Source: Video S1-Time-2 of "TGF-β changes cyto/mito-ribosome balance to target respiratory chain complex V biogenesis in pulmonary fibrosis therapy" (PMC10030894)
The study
The authors measure TGF-β and respiratory chain activity in patients' blood and in a mouse model of lung fibrosis, then treat cultured lung cells with TGF-β1 and examine their mitochondria, respiratory complexes and ribosomes.

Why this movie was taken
It is one of five time-lapse movies (Time-1 to Time-5), alongside five 3D movies, that accompany the imaging of mitochondria in cells given different concentrations of TGF-β1. The cells are most likely A549, a human alveolar epithelial line, treated for 48 hours as in the matching figure. The text does not say which concentration belongs to Time-2, so this cell may be treated or untreated. Imaging is by structured illumination (OMX, ×60 oil objective in the matching figure). Green shows mitochondria; the text does not say how they were labelled or what the blue channel marks. Single panel; the printed clock runs from 0 to 60 s, with about 49 distinct frames. Scale bar 10 µm.

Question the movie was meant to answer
What do the mitochondria look like in a living cell under this condition, and do their shape, arrangement or position change over about a minute?

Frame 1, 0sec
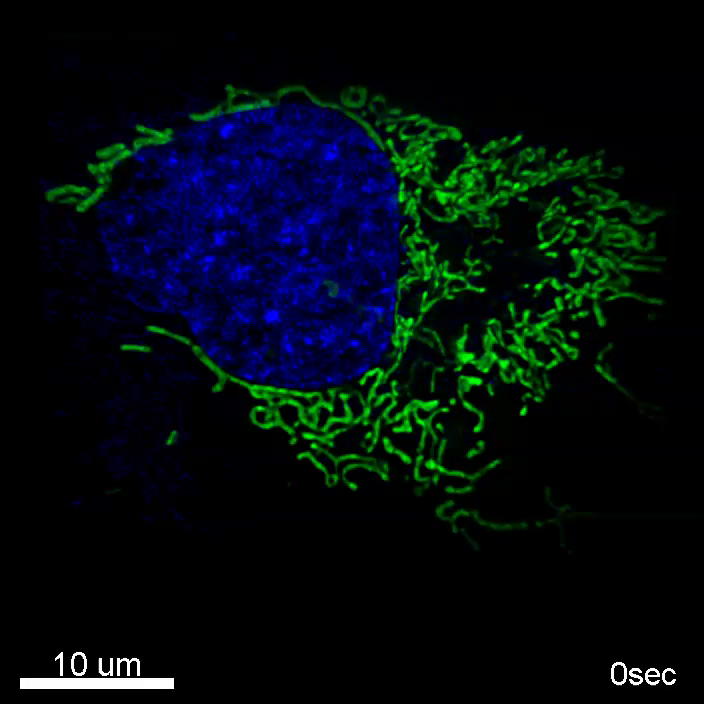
This is a single cultured lung cell, most likely A549, with its mitochondria labelled. The second label fills one large body about 19 µm across with mottled texture, so it is almost certainly the nucleus with its chromatin. In animal cells generally, mitochondria are continually reshaped by fusion (mitofusins, OPA1) and fission (DRP1 at ER contacts), while kinesin and dynein carry them along microtubules. TGF-β1 could shift that balance by altering respiration, but any exposure here probably lasted 48 hours. The movie therefore samples an established state, and one minute can reveal wriggling, short transport and perhaps an occasional division or fusion.

At the start, the network is tubular but divided into many pieces: short and medium rods, some branched, plus longer threads and a few rings or tight loops beside the nucleus. They are mostly slender and even in width, with no widespread swelling or breakdown into dots, although a few thicker patches could be overlapping tubules. The population is polarized, crowding one side of the nucleus, while a few long tubules hug the nuclear edge. Within the crowd lies a mitochondria-poor pocket, perhaps occupied by Golgi, centrosome or vesicles, none of which is labelled. Some apparent breaks may be tubules leaving the optical section. Shape alone cannot reveal the TGF-β1 dose.

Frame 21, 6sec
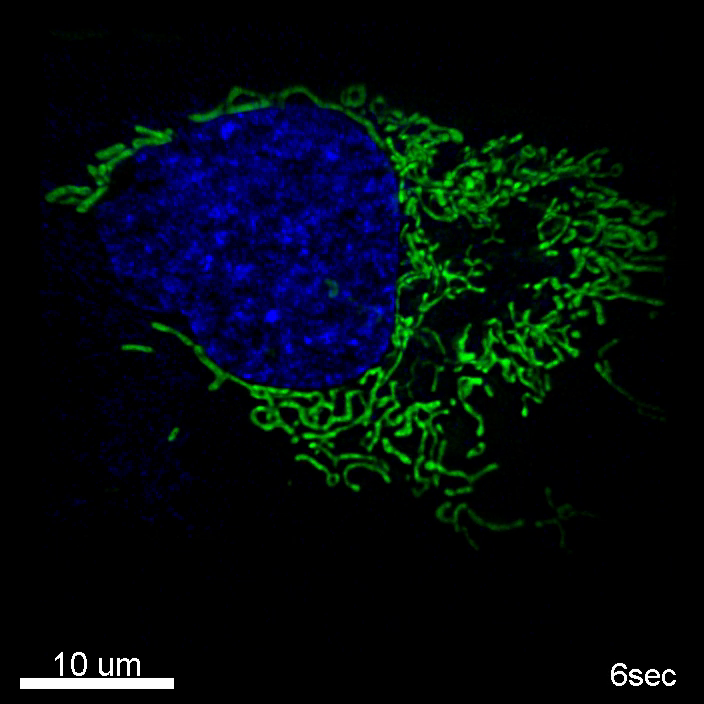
Over these six seconds the mitochondria wriggle in place and the network keeps its layout. Chromatin spots and the nuclear outline hold still, so the shifts are real rather than stage drift. Small shifts appear mainly at free ends and bends: the tubule capping the nucleus relaxes from a pointed kink into a rounder arch, and the tip of the thread along the opposite nuclear edge moves roughly 0.4 µm. That averages below 0.1 µm/s, slower than typical motor-driven runs in other cells, so it probably reflects brief tugs by motors, microtubule bending and thermal jostling rather than directed transport.

The ring beside the nucleus, the polarized crowd and the mitochondria-poor pocket all persist. No division or fusion is convincing; in the crowd, tubules crossing or tilting out of focus could mimic either. A faint patch over the nucleus also stays put, perhaps a mitochondrion above or below it or in a nuclear fold.

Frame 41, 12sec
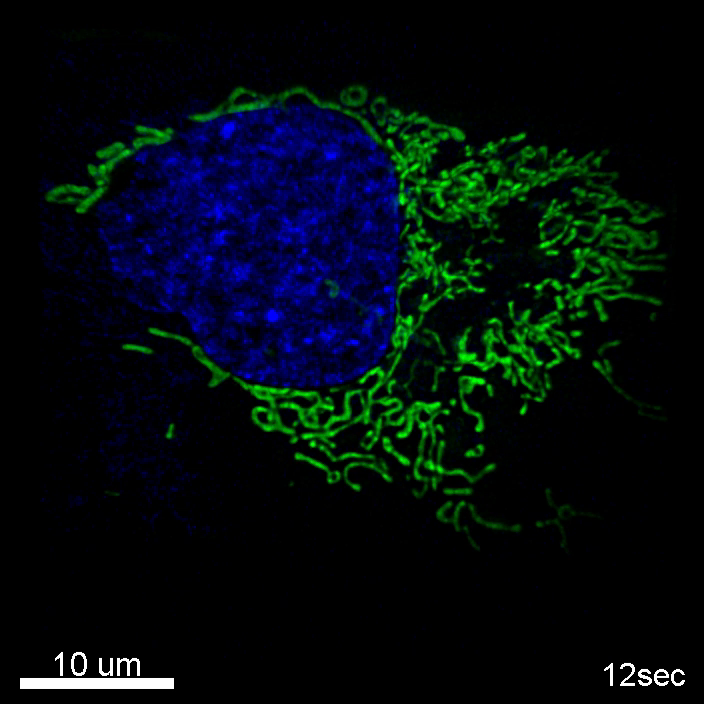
The mitochondria keep flexing in place, and the network layout persists through 12 s. The long thread along the nuclear edge opposite the capping tubule shows the clearest change: its free tip shifts by only a few tenths of a micrometre, while its middle becomes kinked and loop-like. Nearby isolated rods tilt slightly without travelling away. A thread held at some points and free at others would bend this way, probably through intermittent motor pulling or movement of the microtubules and ER it contacts. Tilting through the optical section could also make the kink, so I would not call it a division.

Within the crowd, branches and rings stay recognisable, with no convincing fusion or fission. A small spot of the second label appears beside the nucleus around 8–10 s, then fades, possibly a vesicle crossing the section. It is too brief to identify, and the neighbouring mitochondria do not visibly respond.

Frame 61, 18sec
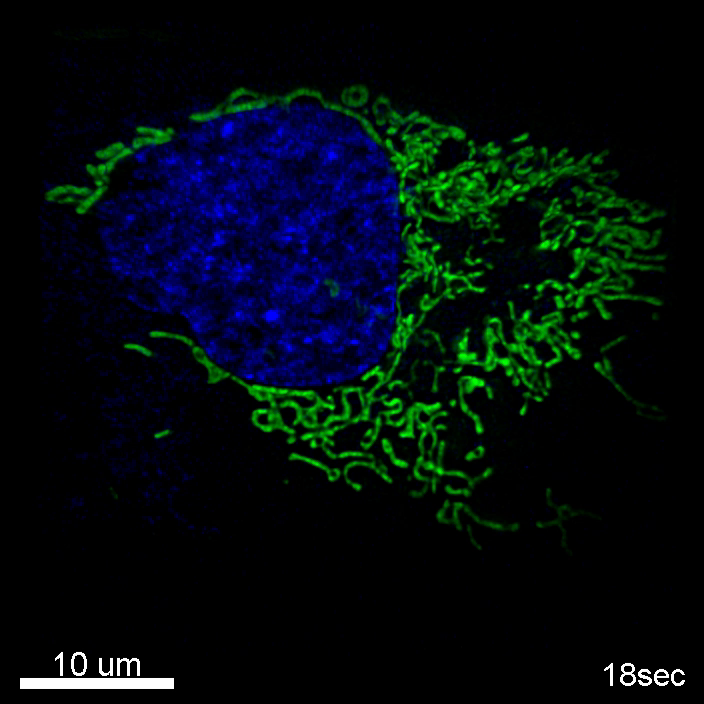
A small isolated mitochondrion, about 1 µm long and lying in the sparse cytoplasm away from the crowd, pivots sharply. It keeps its upright orientation until about 13 s, has turned by well over 45° by 14 s, then mostly holds the new angle through 18 s. One end sweeps nearly 1 µm in about a second, within the range of motor speeds in other cells and much faster than the earlier creeping. A quick turn followed by a hold suggests a tug or capture onto a differently oriented microtubule, although local cytoplasmic flow or jostling could also swing such a short rod.

Longer mitochondria change mainly by bending: the thread along the nearby nuclear edge bows into an arch, and the bend in the capping tubule broadens. Being long and probably held at several points, they cannot swing freely. The ring at one thread's end looks more closed, perhaps because it tilted. The crowd and nucleus keep their layout, with no convincing fission or fusion.

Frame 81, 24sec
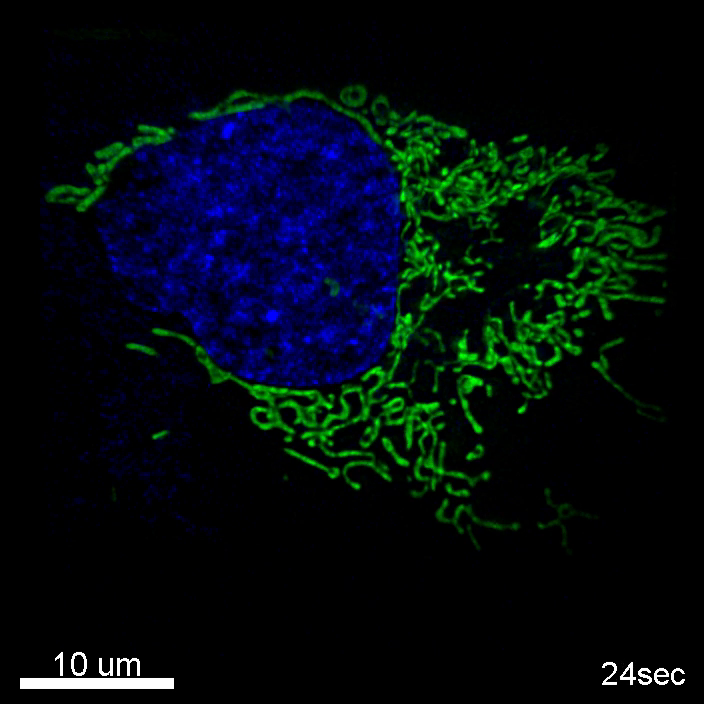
The mitochondria keep changing shape in place, and the clearest change is a slow reach by the bulb-tipped thread below the nucleus. Its free end advances about 0.6 µm while the bulb stays nearly fixed, so the visible thread lengthens from about 3.6 to 4.0 µm. Pulling on one end would do this, though more of the tip could also be entering the section.

The kinked part of the tubule capping the nucleus sinks a little farther, about 0.1 µm here and 0.4 µm since the start, while the smooth arch beside it stays raised. A tubule compressed along its length would buckle outward and flatten when anchors or motors let go, so this is probably a slow release of slack. The two parts run into each other without a visible gap, but overlap could look the same, so I would not call it fusion.

At the crowd's outer edge, a short rod curls into a hook. The rod that pivoted earlier roughly keeps its new angle, supporting tethering over free tumbling. A fainter rod in the sparse cytoplasm, near level at 12 s and oblique by 18 s, is upright by about 20 s, turning gradually where the first snapped round. Chromatin and the overall layout stay put.

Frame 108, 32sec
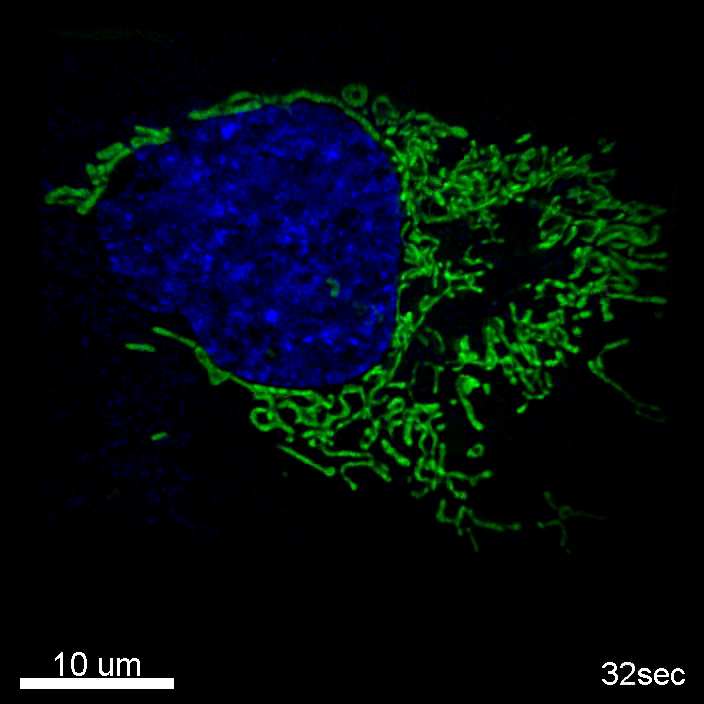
Two pairs of mitochondrial ends come together in this interval, each a candidate fusion. At the cell's outer edge, a curved mitochondrion lay clearly apart from a forked thread until about 20 s. A thin bridge first shows at 22-24 s, weakens, then strengthens, so by 30-32 s the outline runs on into one prong of the fork. The curved piece has brightened since the start, so it may be rising into the section and only now revealing a link. Below the crowd, a hook about 1.6 µm long draws its two ends together and encloses a lumen from about 30 s, becoming a ring roughly 1 µm across. It may have fused with itself, as in donut mitochondria, a form linked to stress in other cells (PMC12377718); touching ends would look the same. Neither event reports TGF-β1 exposure.

Elsewhere the thread along the lower nuclear edge, bowed at 24 s, is nearly straight, and the rod beside it swings toward level, as if slack has been taken up. Below the nucleus, the free end of the bulb-tipped thread gains roughly another 0.6 µm while its bulb follows about half as far. That rate, under 0.1 µm/s, suggests intermittent tugging rather than a sustained motor run. The crowd, mitochondria-poor pocket and chromatin keep their layout.

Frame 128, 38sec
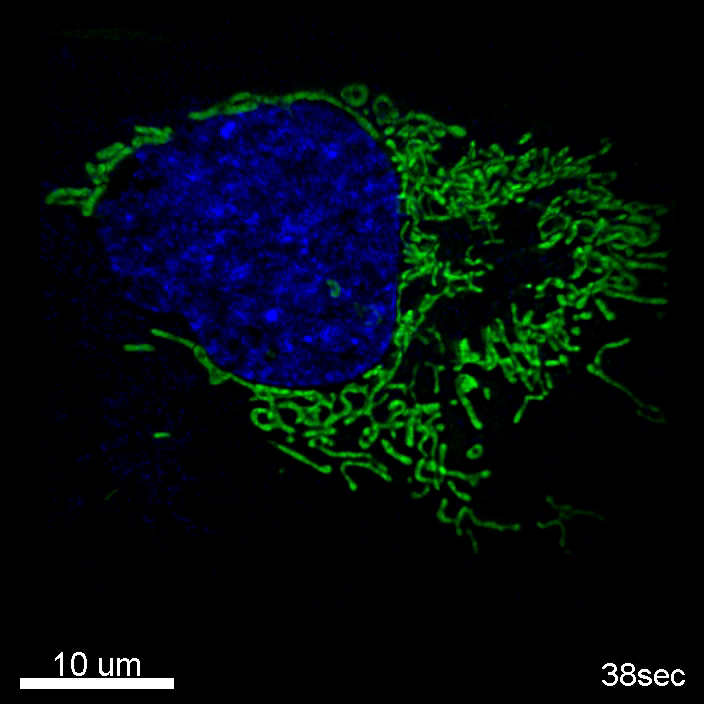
The mitochondria keep being pulled and flexed locally, and many now look slightly wider than at the start. The arch of the capping tubule has broadened from about 0.38 to 0.46 µm and the shaft of the bulb-tipped thread from about 0.27 to 0.33 µm, while chromatin stays equally sharp. A change of nuclear focus is therefore less likely, leaving mild swelling, perhaps from illumination, or a small change in how tubules sit in the section. There is no collapse into dots.

Below the nucleus, the bulb-tipped thread's tapered end gains about another 0.4 µm and the bulb follows by about 0.3 µm, so the thread now slides more than it lengthens. This persistent direction favours slow pulling along a microtubule or a moving ER contact over random jostling. At the lower edge of the crowd, another tubule end projects roughly 0.5 µm farther into empty cytoplasm.

The small ring below the crowd keeps its lumen and rounds up, modestly supporting a closed donut. The curved mitochondrion and forked thread at the outer edge stay joined, which favours a real connection over a brief touch. The rod that pivoted earlier turns further toward level without travelling away. Branches below the nucleus come to enclose a clearer loop; fusion is unproven. The nucleus, polarized crowd and mitochondria-poor pocket remain in place.

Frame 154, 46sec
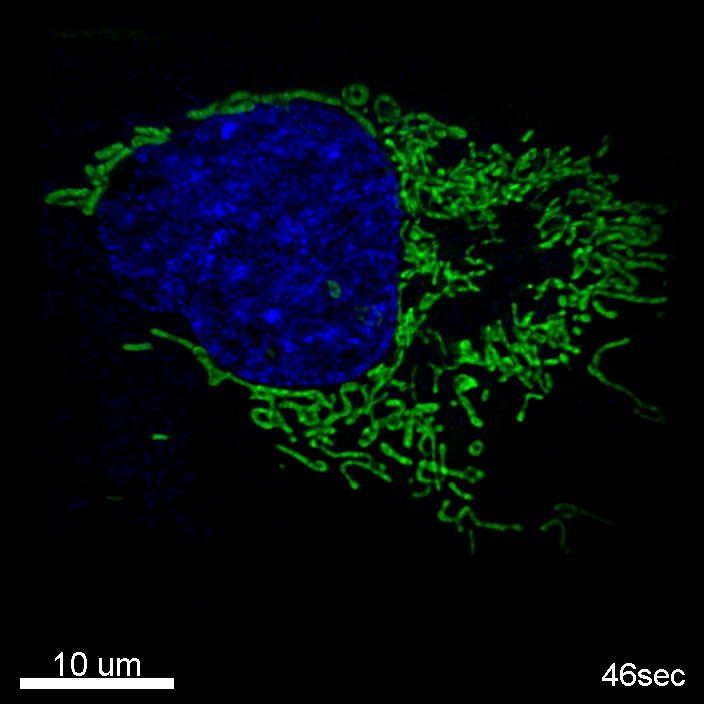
The mitochondria are still moving back and forth locally, and one earlier advance now reverses. Below the nucleus, the bulb-tipped thread's tapered end draws back about 0.4 µm, mostly by 40 s, and the curled bulb later moves toward it, so the thread shortens from about 4.4 to 3.7 µm. My earlier preference for sustained pulling along one track is weakened. Opposing motors, elastic recoil after a grip is lost, or a tip leaving the section would all fit better.

At the cell's sparse edge, a faint mitochondrion with a small loop at its branch point changes shape. Its short arm swings down steadily from 38 s and by 46 s folds over the loop, so the loop looks larger and the arm seems to disappear. The narrow link to the hook-shaped part beside it dims near 46 s. That could be an early sign of fission, but the signal is so weak that tilting or two mitochondria lying in contact are at least as likely.

A second faint rod swings from oblique to nearly level between about 42 and 46 s. It has turned almost half a circle since 12 s while its centre stayed within roughly 0.5 µm, which fits pivoting about a loose tether. The small ring stays closed, supporting the donut reading. The polarized layout and nucleus hold.

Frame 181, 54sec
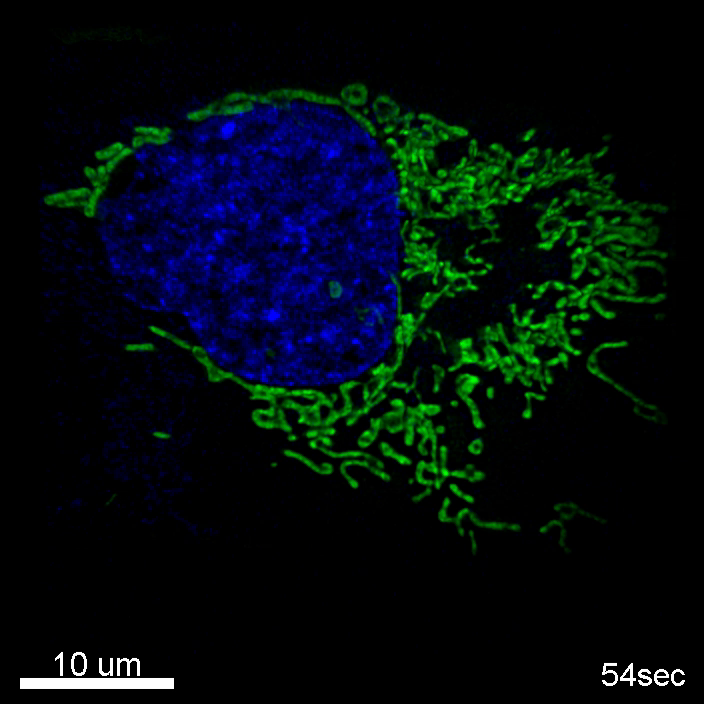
Individual mitochondria are still being tugged back and forth without net redistribution. The faint rod at the sparse edge, which had swung nearly level by 46 s, is oblique again by about 50 s and keeps that angle, reversing its earlier turn, so it probably pivots about a loose tether rather than locking onto a new track. Below the nucleus, both ends of the bulb-tipped thread shift about 0.5 µm toward the bulb side. This whole-thread slide makes loss of the tapered tip from the section a less complete explanation for its earlier retreat, and fits motor pulling or movement of its surroundings.

Along the crowd-facing nuclear edge, a thin tubule's tip points toward the crowd until about 47 s, looks T-shaped at 48 s, and from 50 s points over the nucleus instead. Either the tip flips across or one of two short arms fades as the other appears.

The link between the faint hook and its looped neighbour brightens again by 48 s, so the candidate fission is not supported. The small mitochondrion overlying the nucleus changes from a comma to a rounded body by about 50 s, perhaps by folding on itself, tilting or swelling. The small ring persists, and the overall network remains polarized.

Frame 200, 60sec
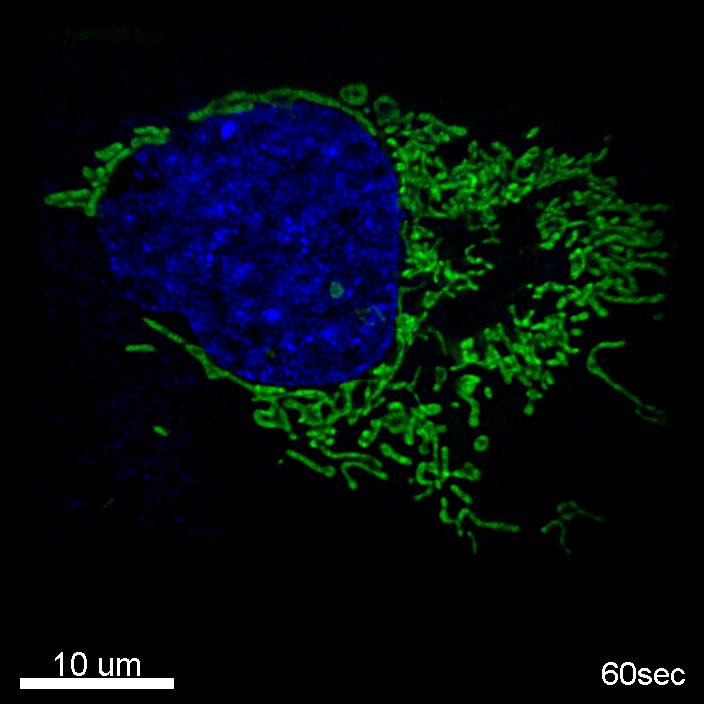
The mitochondria finish the minute still being pulled locally, with the polarized layout intact. At the crowd-facing nuclear edge, the thin tubule, whose tip lay over the nucleus at 54 s, shows a side stub toward the crowd from about 56 s. The stub reaches roughly 1 µm at 58 s and 1.7 µm at 60 s, where it seems to touch a neighbour, while the arm over the nucleus fades. In other cells kinesin KIF5B draws out thin mitochondrial tubules, mainly at ER contacts (PMC7478960); that could fit here, but so could a tip swinging across. Contact could precede fusion, but overlap would look the same. At the opposite nuclear edge, the long thread's free tip reaches about 0.7 µm farther out, consistent with a brief motor pull or straightening under tension.

The rod that first pivoted near 14 s turns onward, past level, to a new oblique angle by 60 s, leaning the opposite way from its start. It has turned about 100° in all without leaving, so its tether is loose. The small ring drifts about 0.4 µm yet stays closed, which favours a real donut over a chance overlap.

Across 60 s, tubules widen: the capping arch goes from about 0.38 to 0.53 µm, consistent with mild swelling. No fission or fusion is proven, and this alone cannot reveal TGF-β1 exposure.

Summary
Mitochondria in this single cultured cell, probably A549, form a divided but tubular population of rods, branches, threads and rings. They crowd one side of the nucleus around a mitochondria-poor pocket, and this layout holds from 0 to 60 s. In other cells, motors, microtubules and ER contacts move mitochondria, while fusion and fission remodel them; none of that machinery is labelled here.

The movement is local and often reversible. The tubule capping the nucleus relaxes from a kink at 0 s to nearly flush by about 28 s. An isolated rod pivots within about a second near 14 s, then turns slowly onward past level by 60 s; a fainter one makes almost half a turn from 12 to 46 s and then swings back, both probably on loose tethers. A bulb-tipped thread reaches out until 38 s and shortens by 46 s. Two candidate fusions appear: a hook becomes a ring by 30–32 s, and a curved mitochondrion at the outer edge joins a forked thread from about 30 s and stays joined. No fission is convincing. Tubules also widen steadily through the minute, with the labelled area growing by roughly 10–15%.

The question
The movie answers partly. It shows well what the mitochondria look like in this cell: mostly slender, partly divided tubules with some rings, polarized to one side of the nucleus (0 and 12 s). Shape and position do change within a minute, by bending, pivoting, shifts of roughly 0.5 µm and gradual widening (12, 32, 46 and 60 s), while the overall arrangement does not (0 against 60 s). Fusion and fission remain unproven because tubules cross and leave the optical section. Since the TGF-β1 dose is unknown and only one cell is shown, the movie cannot say whether treatment shaped this network; that needs the other movies with their doses and many cells.

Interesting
Mitochondria widen gradually over the whole minute: the capping arch from about 0.38 to 0.53 µm and the shaft of the bulb-tipped thread from 0.27 to 0.35 µm. Chromatin stays equally sharp, so nuclear defocus is an unlikely cause. Time-3 and Time-4 of the same series show a similar rise of about 14%, while Time-1 and Time-5 change little. Illumination stress is one explanation; small focus or reconstruction changes are another. Moderate confidence in the widening, low in its cause. Vary the light dose, take z-stacks and add a membrane-potential dye.

Rings occur at two clear sites: one beside the nucleus throughout, and a smaller one below the crowd from about 30 s. They could be donuts made by self-fusion; ring and donut forms are linked to stress in other cells (PMC12377718). Moderately confident they are closed, unsure of origin. Use fast 3D imaging, matrix photoactivation and mitofusin or OPA1 knockdown, and count rings at each dose.

Two small bodies overlie the nucleus from the start: a comma that rounds up by about 50 s, and a fainter looped thread beside it that brightens. They could be mitochondria in a nuclear fold, or above or below the nucleus. The companion 3D-2 movie appears to show this same cell, with the rounder body lying among the nuclear signal, which leans slightly toward a fold. Location uncertain. Z-stacks with a lamin label, or correlative electron microscopy, would settle it.

